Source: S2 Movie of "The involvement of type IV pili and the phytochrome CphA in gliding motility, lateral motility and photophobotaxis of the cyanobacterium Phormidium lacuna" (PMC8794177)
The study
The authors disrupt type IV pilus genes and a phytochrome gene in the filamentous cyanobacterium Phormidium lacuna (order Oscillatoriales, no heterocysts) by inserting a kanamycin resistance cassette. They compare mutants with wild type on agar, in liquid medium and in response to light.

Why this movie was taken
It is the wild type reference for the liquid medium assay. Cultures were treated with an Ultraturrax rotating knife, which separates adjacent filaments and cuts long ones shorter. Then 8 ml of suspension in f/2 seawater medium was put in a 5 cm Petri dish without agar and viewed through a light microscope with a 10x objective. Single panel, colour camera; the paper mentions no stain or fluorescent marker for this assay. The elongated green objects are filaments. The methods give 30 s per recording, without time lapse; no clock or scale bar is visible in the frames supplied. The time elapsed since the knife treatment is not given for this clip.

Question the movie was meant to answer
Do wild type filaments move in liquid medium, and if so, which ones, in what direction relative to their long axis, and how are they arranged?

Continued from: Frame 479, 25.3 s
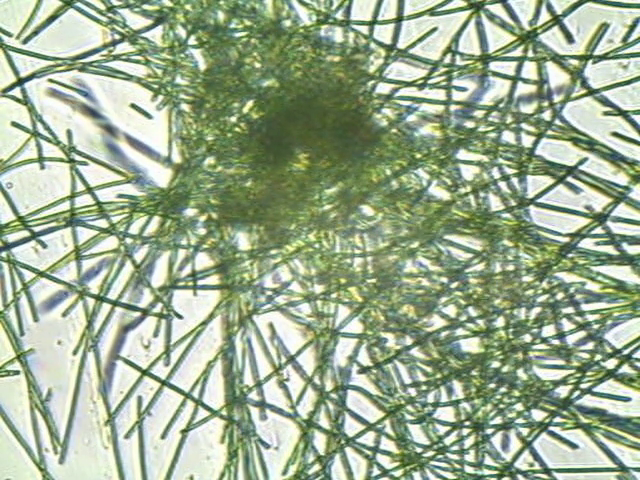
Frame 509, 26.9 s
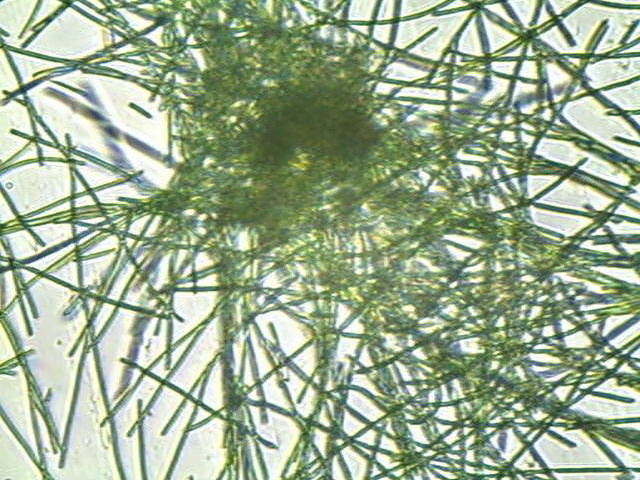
Several loosely held arms left of the core swing coreward together again, so the swing I assigned to a single arm at 25.3 s now looks like the start of another shared reversal. The arm forming the X turns steeper by about one to two widths while its partner hardly moves. Lower down, one blurred tip travels coreward by roughly three widths and fades steadily after 25.9 s, probably tilting out of focus. The arm beside it follows by one to two widths and loses its bent look, so that bend was probably an overlap. Slow local liquid movement or shared hidden filaments fit this repeated back-and-forth, but the still partner rules out a uniformly moving layer.

Not every arm follows. A darker filament on the left flank swings its outer end about three widths downward at a steady rate, apparently pivoting in the mesh.

In-focus gliding remains modest: one tip advances lengthwise toward the core by about a width, and another below the core extends outward similarly. The core stays put.

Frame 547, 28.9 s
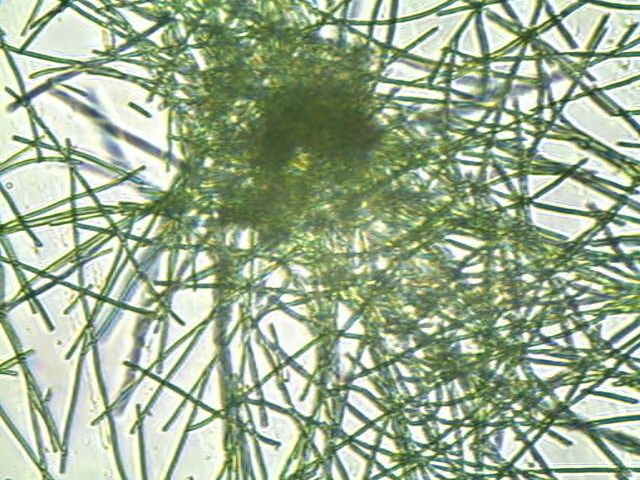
Loosely held arms left of the core keep turning about their inner ends, but not in step, so no single flow carries them all. The dark left-flank filament swings its outer end downward by roughly another five to six widths at a steady rate, crossing in-focus filaments without visibly dragging them. Steady rotation past still neighbours fits a sustained pull or push on its embedded part, although very local flow remains possible.

Lower down, a blurred arm gradually emerges after about 27.6 s, then lengthens and sharpens. It is probably the arm that was fading at 26.9 s, now tilting back toward the focal plane while continuing coreward. The X-forming pair beside the core barely changes, so the shared coreward swing has mostly stalled there.

Gliding remains slower and bidirectional: below left, one oblique filament advances its outer tip by about one to two widths, while another withdraws its tip by about one. The core stays put.

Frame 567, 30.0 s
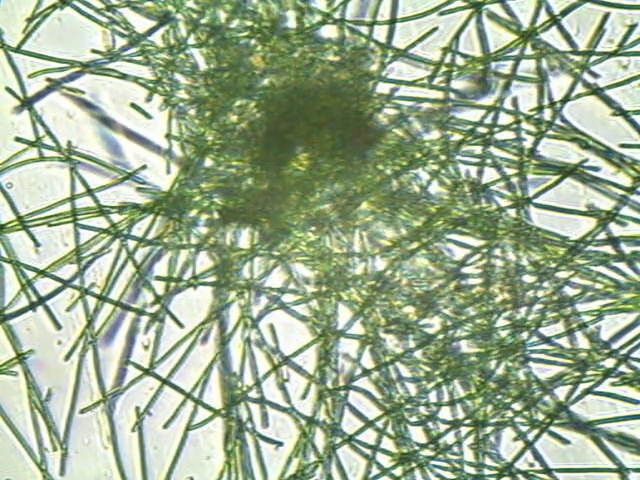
Loosely held arms keep turning through depth while the core stays put, and an in-focus filament below left of the core now pivots too. Its outer tip swings sideways by about three widths within a second at a fairly steady rate, with almost no lengthwise travel, so this is turning about a hold nearer the core, not gliding.

Right of the core, a long blurred filament contracts within about a second into a dark, rounded spot. It is probably tilting nearly end-on, which supports my reading of the earlier dark oval. On the outer, left side of the upright bundle, another blurred arm swings out by two to three widths. The lower-left arm darkens and broadens at its tip, while the dark left-flank filament continues downward by only one to two widths.

Over 30 s, lengthwise sliding of neighbouring filaments in opposite senses, each at a nearly constant 0.35–0.45 widths per second, supports active gliding in liquid: drift would not carry neighbours along their own axes in different directions. The larger swings may be partly passive, and neither pili nor slime is visible.

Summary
Phormidium lacuna filaments are held in a dense core and looser mesh, from which free arms radiate. The core stays almost in place for 30 s while in-focus filaments slide along their long axes, some outward and some inward, each at a nearly constant 0.35–0.45 filament widths per second. Below left of the core, one filament of a V pushes its tip out by about thirteen widths between 0.0 and 30.0 s, and the other leaves the view at a similar speed. Left of the core, an upright filament withdraws its tip by about thirteen widths; it and the second V filament may be two ends of one long filament. Oblique neighbours withdraw by about eleven.

Faster events interrupt this slow sliding. A bundle splits at 3.1 s, a bent filament snaps straight at 9.4 s, and others jump at 10.4, 19.8 and 21.3 s, each within about 0.1–0.15 s, probably as strained contacts give way. Arms projecting into the liquid also swing and tilt through depth; many left of the core turn coreward at 13.1–16.2 s, outward at 18.9–19.9 s, and partly coreward by 26.9 s. Pili working against neighbours or the dish floor, with polysaccharide aiding adhesion, could drive the sliding, but neither is visible. The larger swings may be partly passive.

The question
The movie answers it largely. Wild type filaments do move in liquid: neighbours slide in opposite senses from 1.8 s to the end, at steady speeds that swings and crossings of other arms do not disturb, while a filament and a short piece at the lower-left margin stay fixed. Clear movers belong to the aggregate or overlap other filaments, but hidden contacts and floor contact cannot be judged. In-focus movement is mainly lengthwise, in both directions; sideways swings occur mostly in out-of-focus arms and in sudden releases. Filaments radiate from a core, with bundles and crossings. Whether truly isolated filaments move stays open. So does whether motility built this cluster: in the study's recordings of the pilA1' and pilB mutants, filaments also lie in aggregates, so a cluster alone does not prove pilus-driven assembly.

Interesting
1. *Load and release (3.1, 9.4, 10.4, 19.8, 21.3 s).* Filaments recoil within about 0.1–0.15 s, so contacts can hold them against their own stiffness, perhaps while gliding slowly loads them. Confidence is high for recoil at 9.4 s, moderate for the others, low for what held them. High-speed imaging, with polysaccharide or pilus labelling and pilus mutants, could identify the hold and estimate the force.

2. *Staggered back-and-forth swinging (13.1–26.9 s).* Several arms reverse within seconds of one another. Hidden filaments reversing their traction could move them together, but slow liquid movement is equally plausible. In the pilB recording, the few filament tips checked do not slide lengthwise while they stay in view, yet arms still sway and the aggregate drifts, so swaying need not require gliding. Confidence in a biological cause is low. Tracer beads, a sealed chamber and killed aggregates would separate these.

3. *Still pieces beside moving filaments.* The short marginal piece stays put at 0.0–30.0 s. It may lack a partner to pull on, be stuck or damaged by the knife, or be too short. Confidence is low, with so few examples. Tracking many filaments by length, viability and contact, including pieces brought into contact with others, would test this.

